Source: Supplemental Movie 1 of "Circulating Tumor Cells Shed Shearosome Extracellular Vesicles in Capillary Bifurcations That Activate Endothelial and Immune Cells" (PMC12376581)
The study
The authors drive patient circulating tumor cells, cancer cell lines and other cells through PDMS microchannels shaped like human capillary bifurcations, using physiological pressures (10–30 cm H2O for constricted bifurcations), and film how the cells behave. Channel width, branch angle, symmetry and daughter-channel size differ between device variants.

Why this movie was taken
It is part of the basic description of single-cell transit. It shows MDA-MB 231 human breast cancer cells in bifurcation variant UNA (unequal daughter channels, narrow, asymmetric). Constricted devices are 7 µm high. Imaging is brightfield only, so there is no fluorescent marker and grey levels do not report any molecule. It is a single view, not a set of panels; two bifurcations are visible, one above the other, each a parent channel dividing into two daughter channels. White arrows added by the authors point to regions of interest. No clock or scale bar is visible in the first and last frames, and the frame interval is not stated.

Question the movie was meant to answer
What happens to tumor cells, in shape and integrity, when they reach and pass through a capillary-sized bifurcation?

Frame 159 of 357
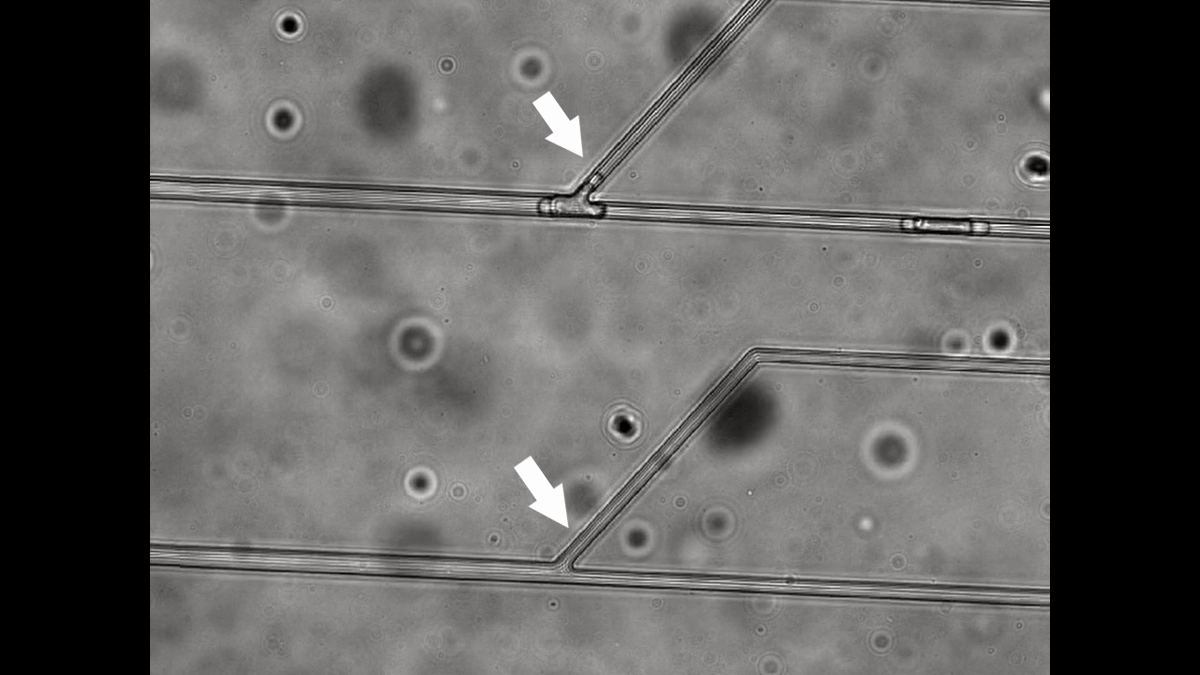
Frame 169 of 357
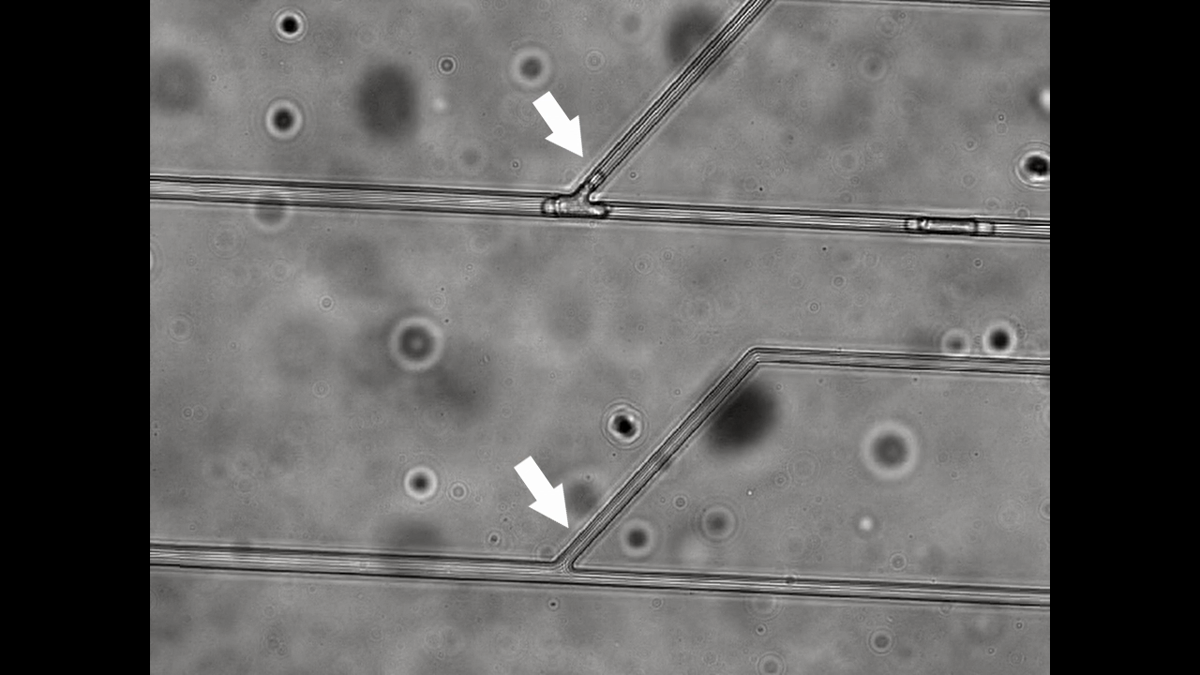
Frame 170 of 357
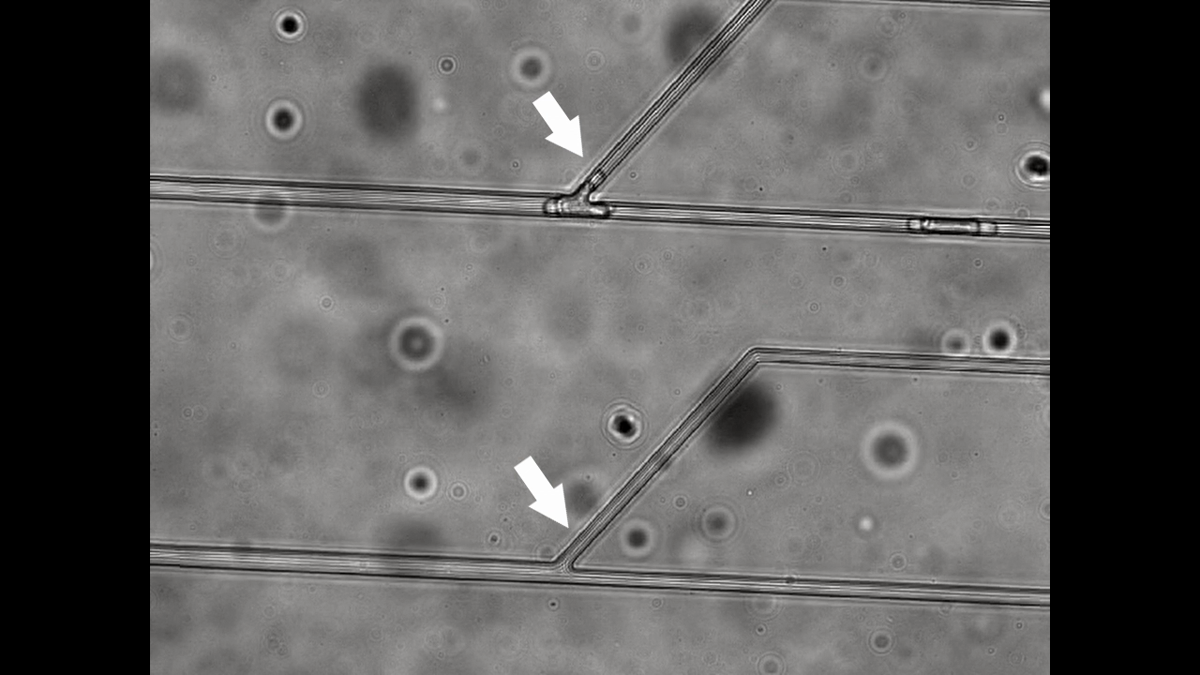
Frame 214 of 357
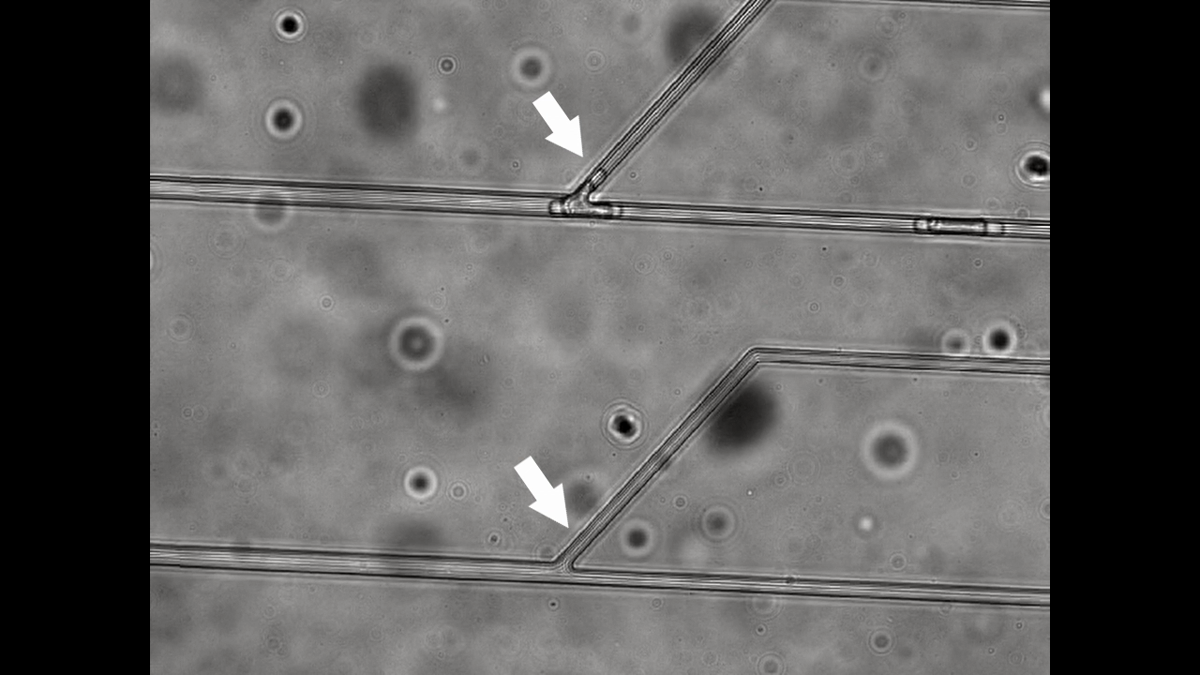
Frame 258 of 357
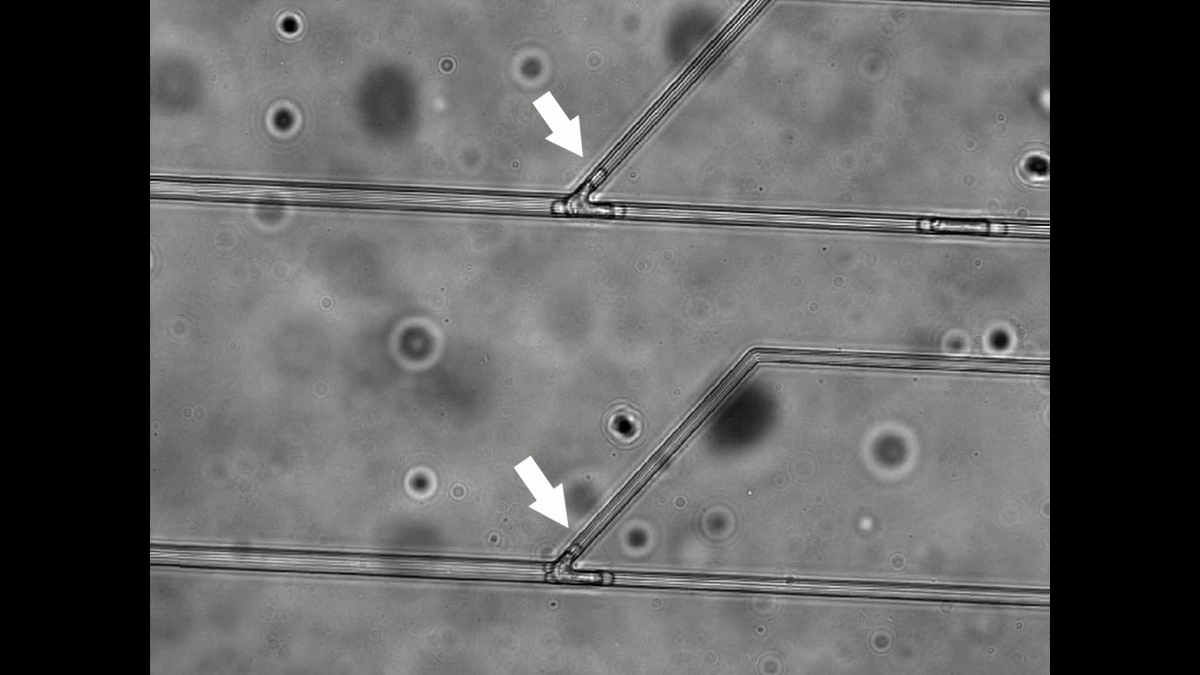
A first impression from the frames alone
The third cell stays deadlocked even though its oblique route is visibly unobstructed, which simple downstream blockage does not explain. Seen: the third cell straddles from 159 to the end, almost four times longer or more than any resolved straddle, while the second cell ahead nearly stops. The visible oblique daughter is empty. Established: a plug downstream in one daughter should reduce drive in that daughter, but not directly in the open one. Inference: if only the straight branch were blocked, the oblique arm should be favored to grow, tear or win, yet its tip stays essentially in place. A loss of drive to the whole upper channel, for example an upstream clog outside the field, would stall both cells and preserve the oblique arm. An unusually stiff or badly placed nucleus, or hidden resistance beyond the visible oblique daughter, could also do it.

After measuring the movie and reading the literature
A stuck tumor cell that keeps its side arm
One of four tumor cells stays caught across a channel fork to the end of the movie, still creeping forward; the other three left shortly after the tip of their side-branch arm disappeared or shortened, which never happened in this cell, but why it stays is untested.

What cannot be tested comes first: this movie has no pressure reading, beads, nuclear stain, clock or view beyond the field, and one stalled cell. Any cause is inference.

What is seen: one of four cells at the two forks does not resolve. The third upper cell arrives at frame 159 and still straddles at 357, with an empty oblique daughter in view. Because each acquired image is repeated about 5.4 times, the stall is at least 37 images, against about 10, 10 and 13 for the resolved cells: at least 2.8 times the longest, not four times any.

The cell is not frozen. Rear, straight front and oblique tip advance about 17, 22-23 and 6-8 px, decelerating, still forward at the end, with no recoil. A full loss of drive should let the arms relax, so the suggested upstream clog is unlikely as main cause. It is not excluded in a partial form: over the first seven images the third cell's rear advanced 10 px, against 10, 13 and 16 px in the other three, a close match to only one of three.

In three of three resolved cells the oblique tip disappears or shortens, and the cell leaves by the straight branch within a few images. The stalled cell shows no such event. The source paper reports long residence before shedding and quick transit after it (Fig. 1K). The simplest inference, at about 55%, is an ordinary pre-shedding straddle that has not resolved. This is no rule: the cell in Movie S6 exits without shedding, and the cell in Movie S7 sheds but stays, with no visible cell in either daughter.

The cell ahead nearly stops while the third cell straddles, keeping its distance within about 8 px (284-293 px depending on the edge rule). So the third cell probably seals the straight branch, and the near-stop ahead is partly its consequence. But the cell ahead had slowed at frame 148, before the third cell was in view, so extra resistance in that daughter may prolong the stall (about 25%).

An open oblique branch does not oblige the cell to take it: UNA daughters are 5.5 and 7 um, the oblique looks slightly narrower, and an arm below its entry threshold can wait. A nucleus on the divider could contribute; Movie S2 shows release as the nucleus slips into one branch. Here it is invisible.

The reader was right that downstream blockage alone does not explain the stall; full loss of drive is unlikely. It is one case of trapping the authors already describe. The shedding-time plot for UNA (Fig. S4B) could not be opened.

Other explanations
1. Resistance in the straight daughter, from U2 or beyond the field, prolongs the stall: about 25%, and may add to the best reading. For: U2 slowed at frame 148 before U3 was in view, while U3 then moved fast, so flow probably favoured the oblique; U3's rear creep was the slowest of four. Against: U3's straight arm gained more (22-23 px) than its oblique arm (6-8 px), and its front was not slower than the other cells'.

2. Loss of drive to the whole upper channel (reader's preferred reading): about 8% as the main cause. Against: fast arrival, no recoil, forward creep to the end; the lower fork, presumably at the same pressure, cleared L4 by about frame 332. For: rear creep was slower than in 2 of 3 cells (clearly) and about equal to the third. A partial or late pressure fall is not excluded.

3. Nucleus wedged on the divider: a possible mechanism within the best reading, about 40% that it contributes. In S2 the body leaves as the nucleus enters one branch; in S7 the nucleus stays bent on the divider. The nucleus is not visible in S1: untested.

4. Hidden resistance beyond the visible oblique: about 7%. U2's tip had gone from the upper oblique by about frame 105 and U3's fast arrival suggests an open path just before 159. The oblique outlet is out of view.

5. Frozen or spliced frames: rejected; held images exist, but the lower fork moves during the same frames.

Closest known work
Nearest: PMC12376581 (source, opened by passages): same cells and device, long residence until shedding, faster afterwards, trapped cells. Left as new: only the description of one straddle that outlasts the movie with a cell queued ahead moving with it.

PMC11042361 (preprint, opened by passages): same residence result; 'cells trapped in the capillary bifurcation'.

PMC13197843 (opened by passages): tumor-cell clusters dissociate in capillary bifurcations; arrest of larger clusters is discussed; no single-cell deadlock in the passages read.

PMC7220926 (not opened, abstract opening in search): a first neutrophil raises resistance in its branch and the next takes the other; active migration.

PMC6187458 (not opened, abstract opening in search): droplet breakup or non-breakup at bifurcations, exit set by flow resistance; no cells.

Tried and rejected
My first draft compared U3's creep with L4 only; repeating it for all three cells showed a close match in 1 of 3, so 'drive is normal' was withdrawn and the probability lowered. A 'constant 291-293 px gap' depends on the edge rule (284-292 px with the other) and is now stated as approximate. Early kymograph baselines gave false edges before frame 62 and for some L1 values; those were remeasured with local backgrounds. U3's front track had a 7 px edge switch and about 4 px in a check. Exponential-plus-linear creep fits do not separate mechanisms. Drift and splices: none found beyond held images. Searches on bubble lodging and trapped capsules found nothing closer.

